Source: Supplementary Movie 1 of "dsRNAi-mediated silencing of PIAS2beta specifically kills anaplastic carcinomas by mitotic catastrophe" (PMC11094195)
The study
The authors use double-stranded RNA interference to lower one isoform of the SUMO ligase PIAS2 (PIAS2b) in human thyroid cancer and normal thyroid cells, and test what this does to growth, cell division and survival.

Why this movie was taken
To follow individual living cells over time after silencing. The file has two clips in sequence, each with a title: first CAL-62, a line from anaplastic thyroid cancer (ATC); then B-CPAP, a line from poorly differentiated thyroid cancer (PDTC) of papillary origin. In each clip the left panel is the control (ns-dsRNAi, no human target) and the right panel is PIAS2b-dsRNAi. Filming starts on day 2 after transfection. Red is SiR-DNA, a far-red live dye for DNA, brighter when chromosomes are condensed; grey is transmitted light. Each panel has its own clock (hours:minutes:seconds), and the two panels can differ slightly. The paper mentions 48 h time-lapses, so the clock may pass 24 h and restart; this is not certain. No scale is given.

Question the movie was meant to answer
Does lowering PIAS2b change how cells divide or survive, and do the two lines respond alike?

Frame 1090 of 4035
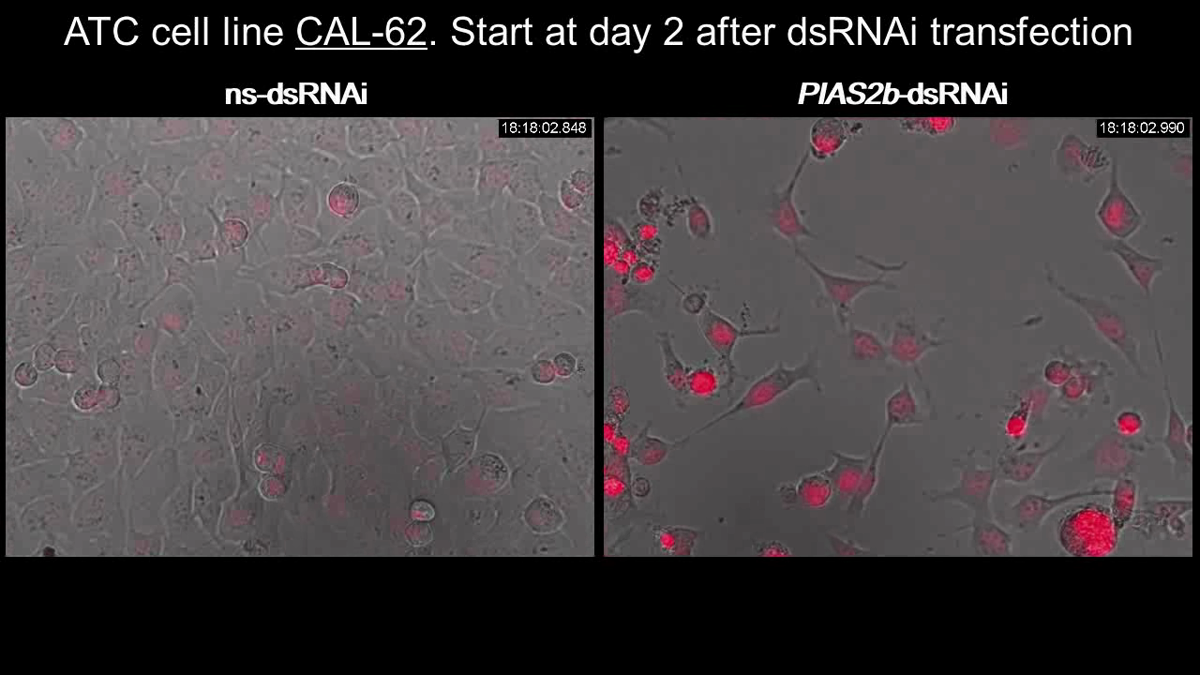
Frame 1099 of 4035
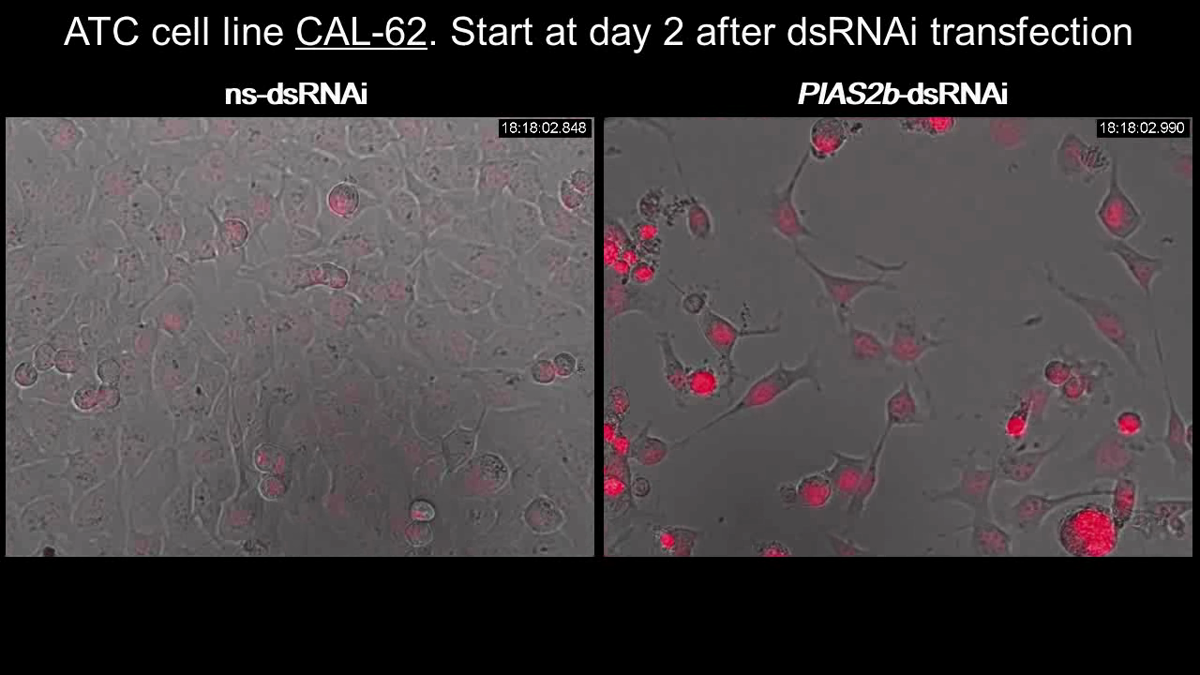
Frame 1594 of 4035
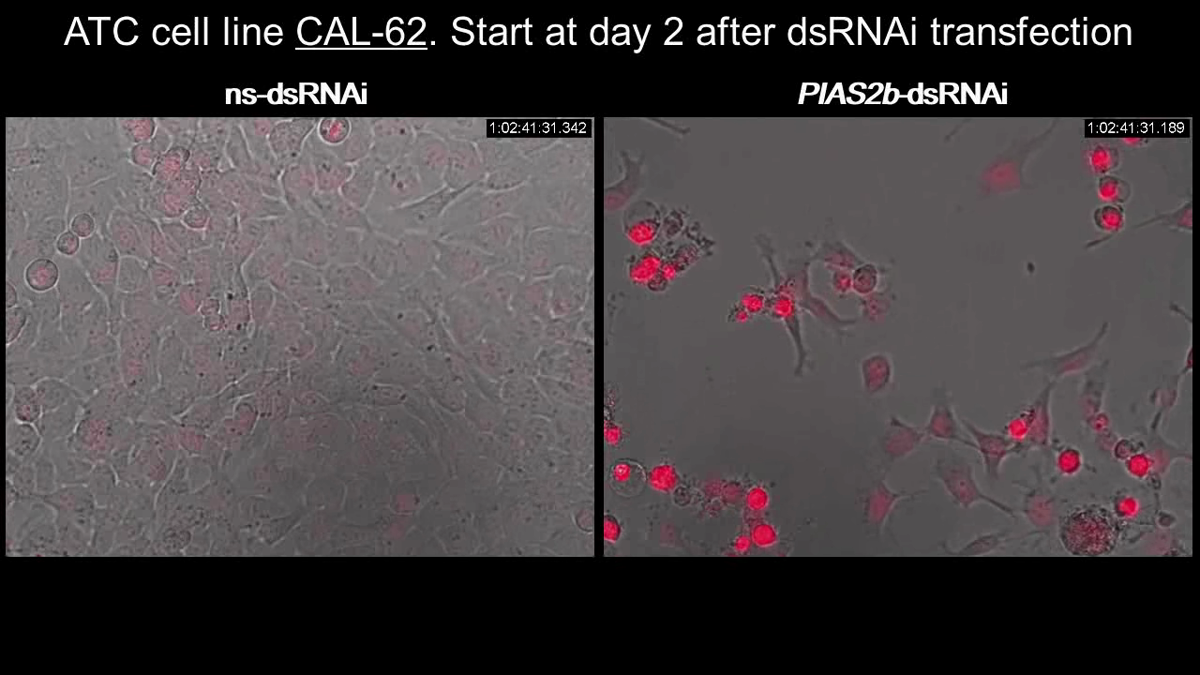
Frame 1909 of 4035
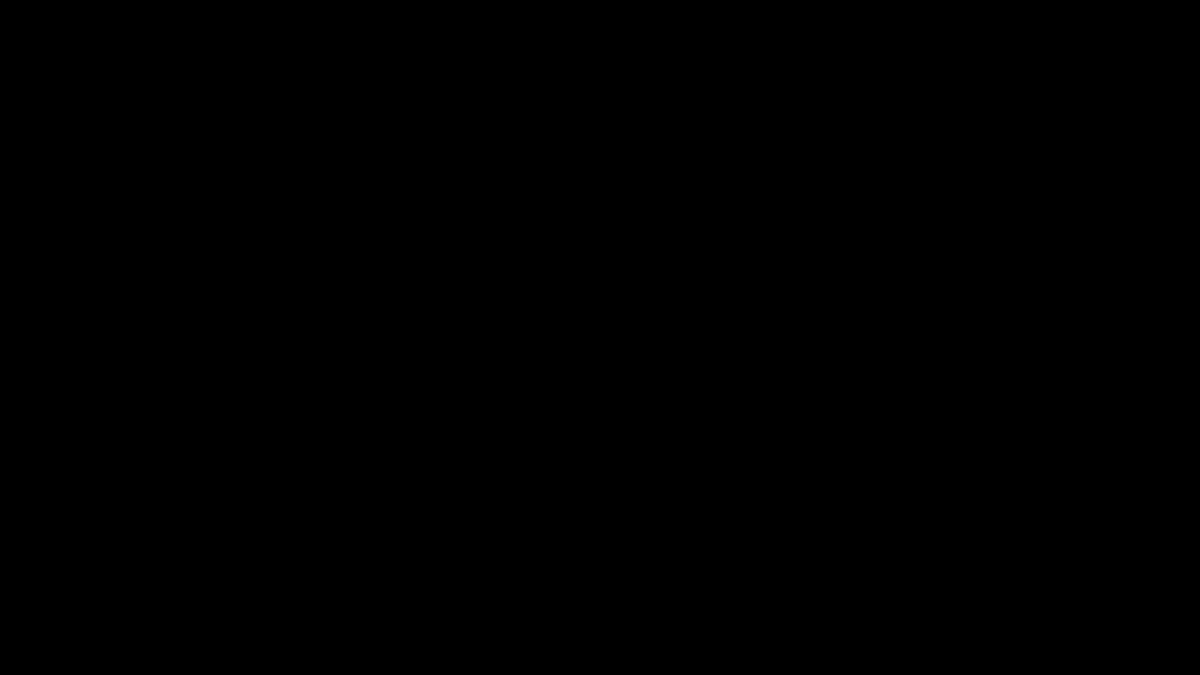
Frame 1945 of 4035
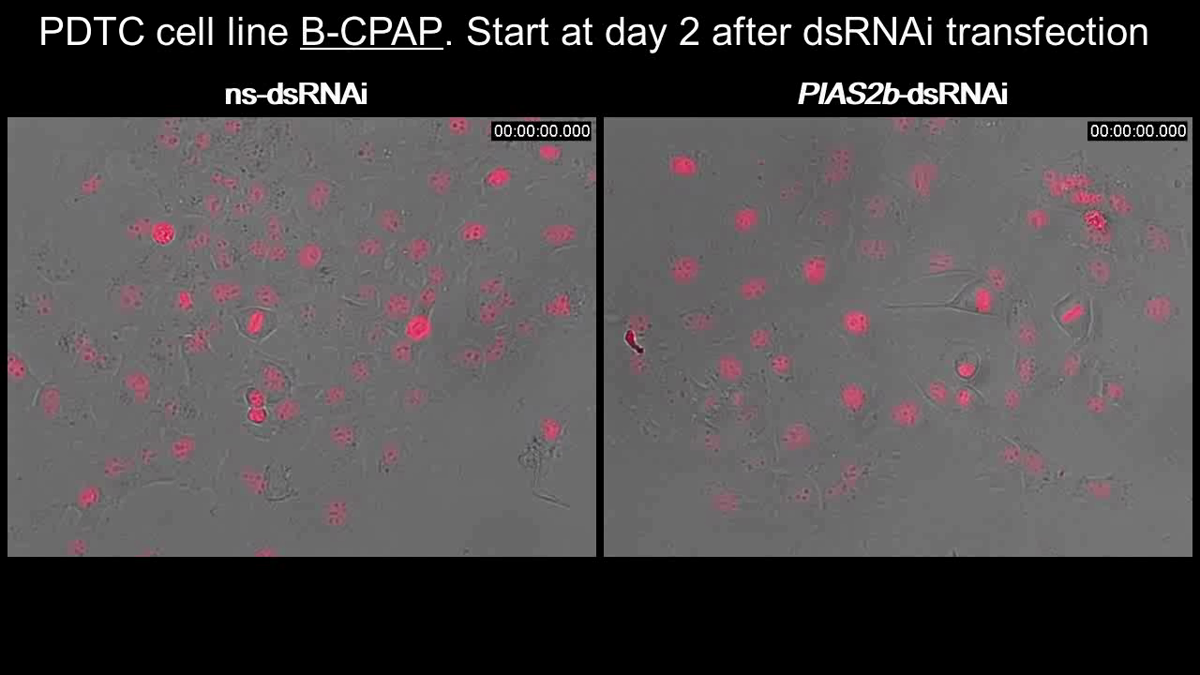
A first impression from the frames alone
Both sisters die together about an hour after a mitosis that looked normal. The frames show a rounded cell with a plate for about 30 min. It gives two daughters by 20:08, which bleb together at 21:09 and are compact, SiR-DNA-bright bodies by 21:39. They never recover. The plate and the separation were on time, so prolonged arrest is not needed for this death. Synchronous death suggests a state inherited from the mother, or damage made at anaphase and shared equally. Correlated death of sister cells is known from other systems. The notes followed only one such pair.

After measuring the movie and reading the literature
Twin cancer cells die together after dividing
In one filmed field of thyroid cancer cells with PIAS2b lowered, one cell divided in about 50 minutes and both daughters blebbed together an hour later and died, but this was a single pair, and matched timing among all the deaths checked was no commoner than chance.

The event is real; its wider meaning is not established. The tests that would settle cause (many tracked lineages, a death reporter, dye-free controls, resolved anaphase) cannot be run on this movie. The two that could be run did not help the claim. Among 18 hand-checked deaths in the silenced CAL-62 field, four of 153 pairs brighten within one 10-minute image, against 2.9-3.8 expected by chance; two of those pairs are hundreds of pixels apart and one is 88 px apart with unknown kinship. And the control does not discriminate: 0 of 7 clear control pairs died together, with three more unclear, against 1 of 11 resolved silenced pairs (9-11, 35).

What is seen: a cell rounds at 19:18, shows a plate from 19:28 to 19:58 and is two cells at 20:08. Both daughters stay round and touching, bleb in the same image at 21:09, and their DNA signal climbs almost in step to 105 and 101 at 21:49, where it stays. The third body in the final column is not a sister but a neighbour dying about three hours later. Touching neighbours die 1-3 h after the pair, so the sisters are closer to each other in time than to the cells around them.

In the same field I saw 17 divisions. Of 11 that could be resolved, one pair died within two hours and ten had both daughters alive at about that time; one of those ten probably dies later, 40 min apart. Six were unresolved, including one re-fusion. Paired early death is therefore not the usual outcome of a completed division here.

For this one case it is shown that no prolonged arrest came first: about 50 min from rounding to split, similar to surviving pairs. Shared ancestry as the reason for joint death is my leading inference, at about 45%; local conditions and coincidence are serious rivals, with a chance match for this pair of 6-21% once both are dying. Whether the chromosomes segregated cleanly, whether PIAS2b loss is responsible, and whether the cause was inherited or made at division are untested. Dye damage is possible but weaker at 10-min imaging.

The source paper already plots death after mitosis in CAL-62 at about 20%, though its text stresses prophase. Sister timing was not found there. The nearest paper opened, on cisplatin-treated HCT116 cells, shows correlated sister death in 93 pairs. What remains new is one example in this setting.

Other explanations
1) Contact or local conditions (~25%): FOR, sisters touch, two more cells in the column die later, and another pair 88 px apart brightens within one image; AGAINST, touching neighbours here are 7-21 images apart, another contacting pair is 10 images apart, and many touching sisters survive. 2) Coincidence in a period of frequent death (~15%): chance match for this pair 6-21% depending on smoothing, given both die; it was also picked afterwards. 3) SiR-DNA/light damage (~10%): 0.1 uM dye; this dose causes severe bridges in four other lines when imaged often, minimised at sparser imaging; here 10 min. Control pairs carry the same dye: 0 of 7 clear pairs died, but 3 more were unclear and one of those may include a shrunken granular daughter, so this is weak. 4) Transfection stress (~5%): not excluded. 5) Imaging artefact: rejected, neighbours stay dim in the same frames.

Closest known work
Nearest, opened: PMC6299096, HCT116 cells under cisplatin; sister apoptosis times correlate (rho ~0.64, 93 pairs) and shared fate was not explained by proximity. Same: sisters resemble each other in death. Different: drug, line, and much larger numbers. PMC11094195 (opened, source): death after mitosis in CAL-62 is already plotted; sisters not compared. PMC6039982 (opened): A549 with yessotoxin, sisters tend to share death modality. PMC10509460 (opened): SiR-DNA plus light causes bridges; rival cause. Abstract only: PMC5962532 (SiR-Hoechst DNA damage), PMC6932922 (yeast daughters decline uncoordinated), PMC6303304 (sister correlations). Left as new: a single pair, ~1 h after an on-time split, under PIAS2b silencing.

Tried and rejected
Splice, duplicate or focus artefact: rejected. Third body as a relative: rejected. Paired death as the usual fate of daughters in this field: rejected (1 of 11 resolved). Excess synchrony across all deaths: not found. Control panel as a discriminating test: inconclusive (0 of 7 clear, 3 unclear). Automatic death detection alone: rejected, it found the sisters but was dominated by tracking breaks (78 onsets, 18 kept by eye); its control-panel list was cut off and is not used. My earlier statement that none of 15 other pairs died within 2 h was too strong, since six divisions are unresolved. Bright objects rise 4 to 16 (silenced; 12 at the last sample) versus 2 to 0 (control), but panel contrast and dye level differ. Movie 2: no divisions to score.

